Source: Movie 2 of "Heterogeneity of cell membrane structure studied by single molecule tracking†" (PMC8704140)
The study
The authors use TIRF microscopy, which lights only a thin layer next to the coverslip, to track single membrane proteins in cultured cells and heart slices. They use the movement of these proteins as a probe of local membrane viscosity.

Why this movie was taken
It shows a primary cardiomyocyte from embryonic mouse heart, cultured on a coverslip, for comparison with other cell types. M2 muscarinic receptors are labelled with the fluorescent ligand Cy3B-telenzepine; spots are labelled receptors. Colours in the video frames appear to be pseudo-colour for brightness. Imaged at 33 fps, 23 °C; printed clock 0.031 to 30.03 s; scale bar 5 µm. Single panel. The last frame is not a camera image but a checkerboard analysis map: each square (about 2 × 2 µm) is coloured by the mean lateral diffusion coefficient of tracks inside it. The colour scale is not given; black has no value.

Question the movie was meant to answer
How do individual M2 receptors move in the plasma membrane, and does their mobility differ between regions of the cell?

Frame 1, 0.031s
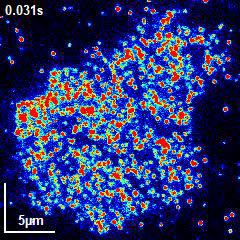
The plasma membrane on the underside of this embryonic cardiomyocyte carries M2 muscarinic receptors, seven-helix proteins that slow the heart. In other work, acetylcholine from the vagus nerve makes M2 activate Gi/o, which lowers cAMP and frees Gβγ to open GIRK potassium channels. Here the receptors carry Cy3B-telenzepine, an antagonist, so the movie should follow mostly inactive receptors rather than signalling. Their thermal wandering in the bilayer is the probe: lipid viscosity, crowding and the cortical cytoskeleton all resist it, and local differences could yield different diffusion coefficients across the cell.

At the start, the membrane is densely labelled, with hundreds of spots outlining an irregular, lobed contact with the glass. Many are small enough to be single receptors, but larger bright patches, notably along one angular margin, probably hold several receptors too close to resolve. True clusters, folded membrane or ligand trapped at the edge are alternatives. Sparser areas may have fewer receptors or membrane lifted out of the TIRF layer. The scattered spots beyond the cell are probably ligand stuck to the glass; if so, they should stay still. One frame cannot show mobility, so whether the patches are anchored or fluid remains open.

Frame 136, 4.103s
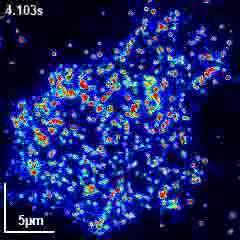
The M2 receptors are wandering within a membrane whose footprint stays nearly fixed, so the motion belongs to the proteins rather than to the cell crawling. The pattern inside the outline is largely reshuffled within about 0.5 s and bears little resemblance to the start by 4 s, while spots outside the cell hold their positions, as expected for ligand stuck to glass. For scale, a receptor diffusing at 0.17 µm²/s, the value measured in similar embryonic cardiomyocytes (PMC3605596), would stray about 1.7 µm in this time.

Most large patches break up while others form elsewhere, which favours chance crowding of mobile receptors over anchored clusters. Two features temper this. The angular margin stays denser than the rest even as its patches reshuffle, and one patch just below the upper lobes recurs within about 0.5 µm from 0.8 to 3.7 s. Slower diffusion, folded membrane or closer contact with the glass could each favour crowding there.

Labelled receptors also become sparser, fastest in the centre, where bright coverage falls to less than half against about two thirds along the rim. Cy3B photobleaching is the likeliest cause, since some off-cell spots fade too; internalisation or ligand loss should be slower. Video compression dims and blurs spots, so exact losses and individual paths cannot be judged here.

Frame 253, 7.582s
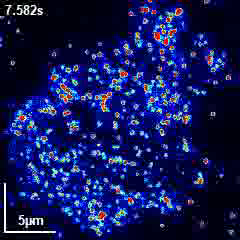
The M2 receptors keep diffusing while the fluorescent pool thins, most clearly across the middle and lower right of the footprint, whereas the upper lobes and much of the margin stay better populated. Photobleaching still fits best, because the cell outline barely shifts.

The uneven loss may reflect how slowly diffusion refills the membrane: at the published 0.17 µm²/s, a receptor strays only about 1.5 µm in 3.5 s, too little to restock the centre. Unbleached receptors on the upper cell surface, outside the TIRF layer, could enter around the edges. A brighter laser centre, or a centre lifted off the glass, are alternatives.

Bright patches change shape between moments but recur in the upper lobes, so chance crowding probably acts on a locally denser pool rather than uniformly. Thinning leaves more receptors well separated, which should make tracking easier, although compression exaggerates the final drop. Regional mobility cannot yet be judged.

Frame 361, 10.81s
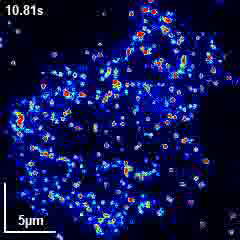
The M2 label now looks like a mixture: most receptors keep wandering, but about a dozen spots in the thinning centre barely move. Bright patches in the upper lobes dissolve and re-form within about half a second. Yet these fixed spots reappear at the same place, within a few tenths of a micron, in nearly every moment across 3.2 s, as do a pair near the upper tip. At the published 0.17 µm²/s, a free receptor would typically have strayed about 1.5 µm. They could be receptors held by the cortical cytoskeleton or a coated pit. Ligand stuck to the glass is likelier: when receptors were blocked with atropine in CHO cells expressing M2, only a few completely immobile spots remained (PMC3605596).

A patch between the centre and lower margin changes shape but recurs within about 1 µm. This softens my earlier reliance on chance crowding: receptors may pass through a favoured site, perhaps one that slows them or lies closer to the glass.

Overall, labelled receptors keep thinning, most plainly around the centre, consistent with continued photobleaching and slow refilling.

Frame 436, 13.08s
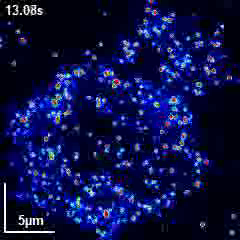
The M2 label now separates more clearly into wandering and nearly fixed spots. Around the edge and in the upper lobes, receptors keep regrouping within about 0.4 s, as mobile proteins would. In the sparse centre and left-centre, however, many of the same spots sit within a few tenths of a micron of their positions 2.3 s earlier and reappear at nearly every moment between. At the published 0.17 µm²/s they should have strayed about 1.3 µm, so any that are receptors must be strongly held.

These spots hold still like the off-cell spots, so ligand stuck to the glass beneath the cell remains the simplest reading; cytoskeletal tethering or coated pits remain possible. As mobile receptors bleach and refill the centre slowly, the fixed ones would naturally stand out.

The suspected favoured site below the centre is still bright at 11 s, then loses roughly two thirds of its label by 12.5 s, weakening the case for lasting capture. Overall thinning is modest.

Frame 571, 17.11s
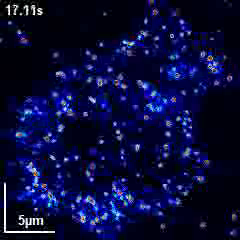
The labelled M2 pool is shrinking into a patchy rim, as expected if Cy3B bleaches faster than diffusion brings in fresh receptors. The left-centre stays nearly empty, and the upper lobes, which I had called better populated, thin clearly. The outline still holds, so the cell has not obviously retracted. Off-cell spots thin much less than the centre, so a weaker laser toward the edge of the field may help preserve the rim.

Mobile receptors keep regrouping, but some sites persist. A group at the upper right of the main body, below the lobes, changes shape yet recurs throughout, close to the patch that recurred in the first four seconds. Local trapping, folded membrane, closer contact with the glass or a nearby supply could each explain this, so it need not mean slower diffusion. The bright chain at the lower-left margin is less telling, because at least one of its spots stays fixed throughout these 4 s and mobile receptors merely gather around it.

Several isolated spots in the centre and along the edge also keep their places across 4 s, when a receptor at 0.17 µm²/s would stray about 1.6 µm. Off-cell spots do the same, which still favours stuck ligand, although tethered receptors remain possible. If tracked as receptors, they would lower the apparent mobility of sparse regions.

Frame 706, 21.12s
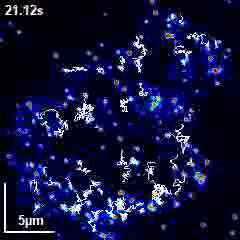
The M2 receptors' wandering now becomes readable as paths, apparently computed tracks laid over the image between 21.01 and 21.06 s. They appear already several microns long, so they record earlier motion and their sudden appearance is not a cellular event. Most bend and double back, as expected when lipid collisions randomise a protein's direction. Several span 2 to 4 µm, suggesting that at least some receptors roam well beyond a small, fixed compartment. Without track durations, these spans cannot give diffusion coefficients.

Near the left margin one path traces an open loop about 2 to 3 µm across, while its neighbour fills a compact tangle of similar size; either could join the routes of two overlapping receptors. Another runs about 2 µm along the upper-left edge within a narrow strip, perhaps guided by a membrane fold or cortical filaments. Chance alone can produce all three shapes.

Off-cell spots and several fixed central ones carry no obvious path. If the map uses the same selection, my concern that stuck spots would lower apparent mobility weakens. The overlay obscures further bleaching, but the sparse centre persists and the cell's footprint still holds.

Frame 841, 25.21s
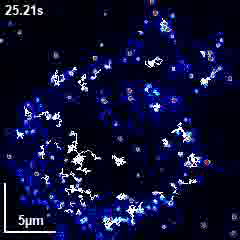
Individual M2 receptors can now be followed long enough to show that mobility varies from one path to the next. Paths grow while a receptor is tracked and later vanish; bleaching, loss from the TIRF layer or tracking failure would each end one. The compact tangle near the left margin loses most of its length at about 22.0 s, yet a shorter path stays at the same spot until about 23.4 s. The tangle therefore probably joined at least two receptors rather than confining one.

In the sparse left-centre, one path builds over about 4 s from a short trace to roughly 3 µm, around a dense knot. Two arms then appear within 0.7 s, perhaps from a rapid excursion, a second receptor or a linking error. Near the centre, another receptor spans only about 1.3 µm in 2.5 s or so, about what free diffusion at the published 0.17 µm²/s predicts, so it needs no trap.

Long paths may survive here because isolated receptors are easier to follow than crowded ones at the rim. Stationary spots still mostly lack paths. The upper lobes keep thinning, while the upper-right group persists, still unexplained.

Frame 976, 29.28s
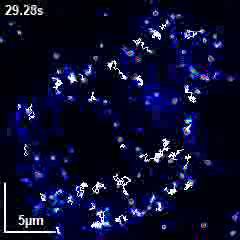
M2 receptors move between the sparse interior and the crowded rim, as free diffusion through a continuous membrane would allow. The central receptor whose path was compact at 25 s goes on to leave that spot, its path reaching about 3 µm before vanishing at about 28.1 s, which further weakens the case for a trap. On the opposite side, paths starting near the right margin spread inward over the last 2 s or so, though crossing tracks could make one receptor's route look longer. Such exchange would slowly refill the bleached centre.

The long left-centre path probably combined at least two receptors: its upper loop and lower knots disappear at about 27.3 s, while the arm toward the centre, which had advanced nearly 1 µm by 27.1 s, stays until about 28.1 s. The arm and the central path grew at the same time and so mark different receptors, although both vanish at the same moment. That region then loses nearly all its paths, most likely through bleaching. The upper-right group persists to 28.6 s but looks dimmer by 29.3 s, too briefly to call dispersal. Mobile label survives best around the rim, so the centre's late estimates may rest on few receptors.

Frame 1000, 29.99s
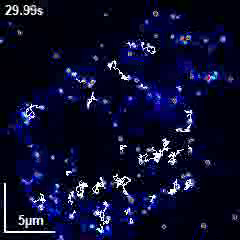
The M2 receptors are still diffusing as the recording nears its end, and the mobile ones have not settled anywhere. Along the right margin, paths that already spanned about 2 µm send an arm about 0.8 µm inward within the last 0.7 s, close to the 0.7 µm expected of a free receptor at the published 0.17 µm²/s. Two pieces lie end to end there and both grow, so more than one receptor is probably involved. On the opposite margin, a compact tangle gains an arm about 1 µm long pointing inward.

Meanwhile paths in the upper lobes and upper-right margin end one by one, as independent bleaching or tracking losses would produce, rather than membrane retraction. The upper-right group brightens again by 29.6 s, so its earlier dimming was fluctuation, not dispersal.

Several isolated spots inside and outside the cell stay put without paths, still best explained as stuck ligand. Short, unevenly distributed tracks make any regional mobility difference uncertain by eye.

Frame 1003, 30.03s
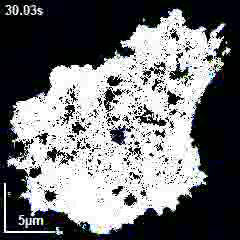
M2 receptors have together explored nearly the whole underside of the cardiomyocyte, as expected for a continuous fluid membrane. The dense fill appears within 0.04 s, so it is probably every accepted track from the 30 s laid over one image, not a cellular change. It matches the cell's footprint, and the off-cell spots carry almost no tracks.

Paths cross the centre too, filling about four fifths of it against nine tenths of the rim and the lower part. This argues against my earlier idea that the centre was lifted off the glass, and its mobility estimates should rest on more receptors than I feared.

Gaps about 1 to 1.5 µm wide remain, and most of the largest sit on spots that held still for seconds earlier, including near the centre and lower margin. Probably, the analysis rejects fixed spots and cannot follow receptors passing through their glare. True exclusion by adhesions or surface debris is possible. Gaps without such a spot may be places that too few tracks happened to cross. Track density reflects labelling and tracking success, so it does not measure diffusion.

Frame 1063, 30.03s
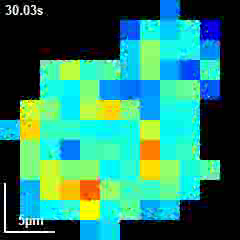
M2 receptors appear to move through a mostly similar membrane with modest regional differences in mobility. The clock has stopped, so this is a 30 s summary, not a cellular change. Warmer colours probably mean faster: in a companion movie of another cell, regions densely filled by roaming tracks take the warm end and regions of tiny tracks the cold end. Most 2 µm squares are then intermediate, including much of the sparse centre, so low receptor density there does not mean slow diffusion.

Slower squares gather in the upper right and in a band below the upper lobes, near the persistent upper-right group. Before tracks were drawn, the spots in both areas also reshuffled more slowly, at about 0.18 µm²/s against 0.23 for the whole cell, which strengthens the case for local slowing there. Denser cortical actin, protein crowding or folded membrane could cause it. Faster areas lie lower left, right of centre and, chiefly in one square, at the left margin, where spots also reshuffled fastest, although crowding may inflate that estimate.

Before averaging, fast and slow patches less than a micron across intermingle almost everywhere, as short random tracks alone would produce. Some coherent areas survive averaging, but edge squares rest on less membrane, and curved membrane there can look slow. Without a printed scale or error estimates, the map suggests regional mobility differences but cannot establish viscosity differences.

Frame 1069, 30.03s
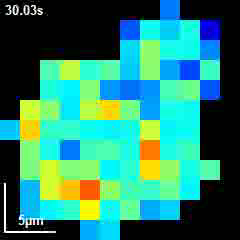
The cardiomyocyte's mobility pattern has not changed: the clock is still stopped, and the same 30 s averages have only sharpened as compression residue clears.

The clearer map keeps an M2-slow band about 6 µm long below the upper lobes, but one of its squares directly abuts a fast one. In other membranes lipids typically diffuse at about 1 µm²/s, crossing 2 µm in roughly a second, so lipid composition alone should not easily hold so sharp a step for 30 s. Cortical actin, anchored proteins or adhesions could maintain one. Few or short tracks per square could also create a single step, but independent noise explains the whole pattern less well: neighbouring squares resemble each other more than when the same values are shuffled. A companion movie whose square, even field looks simulated shows no such resemblance.

The lone slow square in the left-centre fits sampling noise equally well. The slowest squares lie at the upper-right edge, where curvature and sparse coverage weaken any reading. Regional slowing is the likelier reading, but its cause is unresolved.

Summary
M2 receptors, held mostly inactive by the antagonist Cy3B-telenzepine, wander thermally through the cardiomyocyte's lower membrane. Lipid viscosity, crowding and the cortical cytoskeleton can all resist this motion. At 0.031 s hundreds of labelled spots fill a lobed footprint. The pattern is largely reshuffled within about 0.5 s while the outline stays nearly fixed, so proteins are moving rather than the cell crawling. Most early bright patches break up, as chance crowding of mobile receptors would predict, but one below the upper lobes keeps recurring.

Label then thins, fastest in the centre, leaving a patchy rim by 17 s. Photobleaching with slow diffusive refilling fits best. From about 8 s, nearly fixed spots stand out, probably ligand stuck to the glass. Tracks overlaid from 21.06 s show irregular, doubling-back paths, several spanning 2 to 4 µm, with some crossing between rim and interior; some apparent tangles and loops join more than one receptor. At 30.03 s the accumulated tracks cover most of the footprint, and the map summarises mobility square by square.

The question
The movie answers partly. Individual receptors mostly wander irregularly without settling, as Brownian motion would look; the tracks from 21.12 to 29.99 s show this best. Straight, looped and compact paths can all arise by chance or by overlap, so confinement is not demonstrated. The spread of the spots gives about 0.2 µm²/s for the whole cell, close to the 0.17 µm²/s published for M2 in cultured embryonic cardiomyocytes, where motion fitted free diffusion (PMC3605596).

The 30.03 s map suggests mobility differs between regions. With warmer colours read as faster, most squares are intermediate, slower ones gather in the upper lobes and a band below them, and faster ones lie at the left margin, lower left and right of centre. Neighbouring squares resemble each other more than chance, and spots in the slow areas also reshuffle about a fifth more slowly, so sampling noise is unlikely to explain everything. Without a scale, track counts or errors, single squares cannot be trusted, and the differences cannot be assigned to membrane viscosity alone.

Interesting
1. The centre loses label before the rim. By 21 s the rim keeps nearly half its resolvable spots and the centre about a fifth. Bleached receptors may be replaced mainly from unlit membrane around the edge. Another cell in the companion movies keeps a bright rim all round its outline, whereas a square field that looks simulated thins without one. Moderately sure of bleaching, less sure of edge resupply, because off-cell spots also thin less, so a brighter laser centre could contribute. Bleaching the whole contact, then imaging recovery, should show fluorescence entering from the rim; fixed cells would control for bleaching and beam shape.

2. A slow band about 6 µm long below the upper lobes directly abuts a fast square and lies near a group of receptors that repeatedly re-forms from the first seconds on. Cortical actin, adhesions or folded membrane could slow receptors there. Moderate to low confidence: two readouts agree, but from one cell. Bootstrapping tracks and repeat movies would test whether it is real; labelled actin, mild latrunculin and a lipid tracer would separate cytoskeletal from lipid effects.

3. Some spots beneath the cell stay fixed for seconds, like those outside it, and most of the largest gaps in the accumulated tracks sit on them. Stuck ligand is likeliest: in CHO cells expressing M2, atropine removed cell-specific labelling but left a few immobile spots (PMC3605596). Tethered receptors or coated pits remain possible. Moderate to high confidence. The same block on these cardiomyocytes should remove receptor-bound spots but spare stuck ligand; clathrin co-imaging would test for pits.

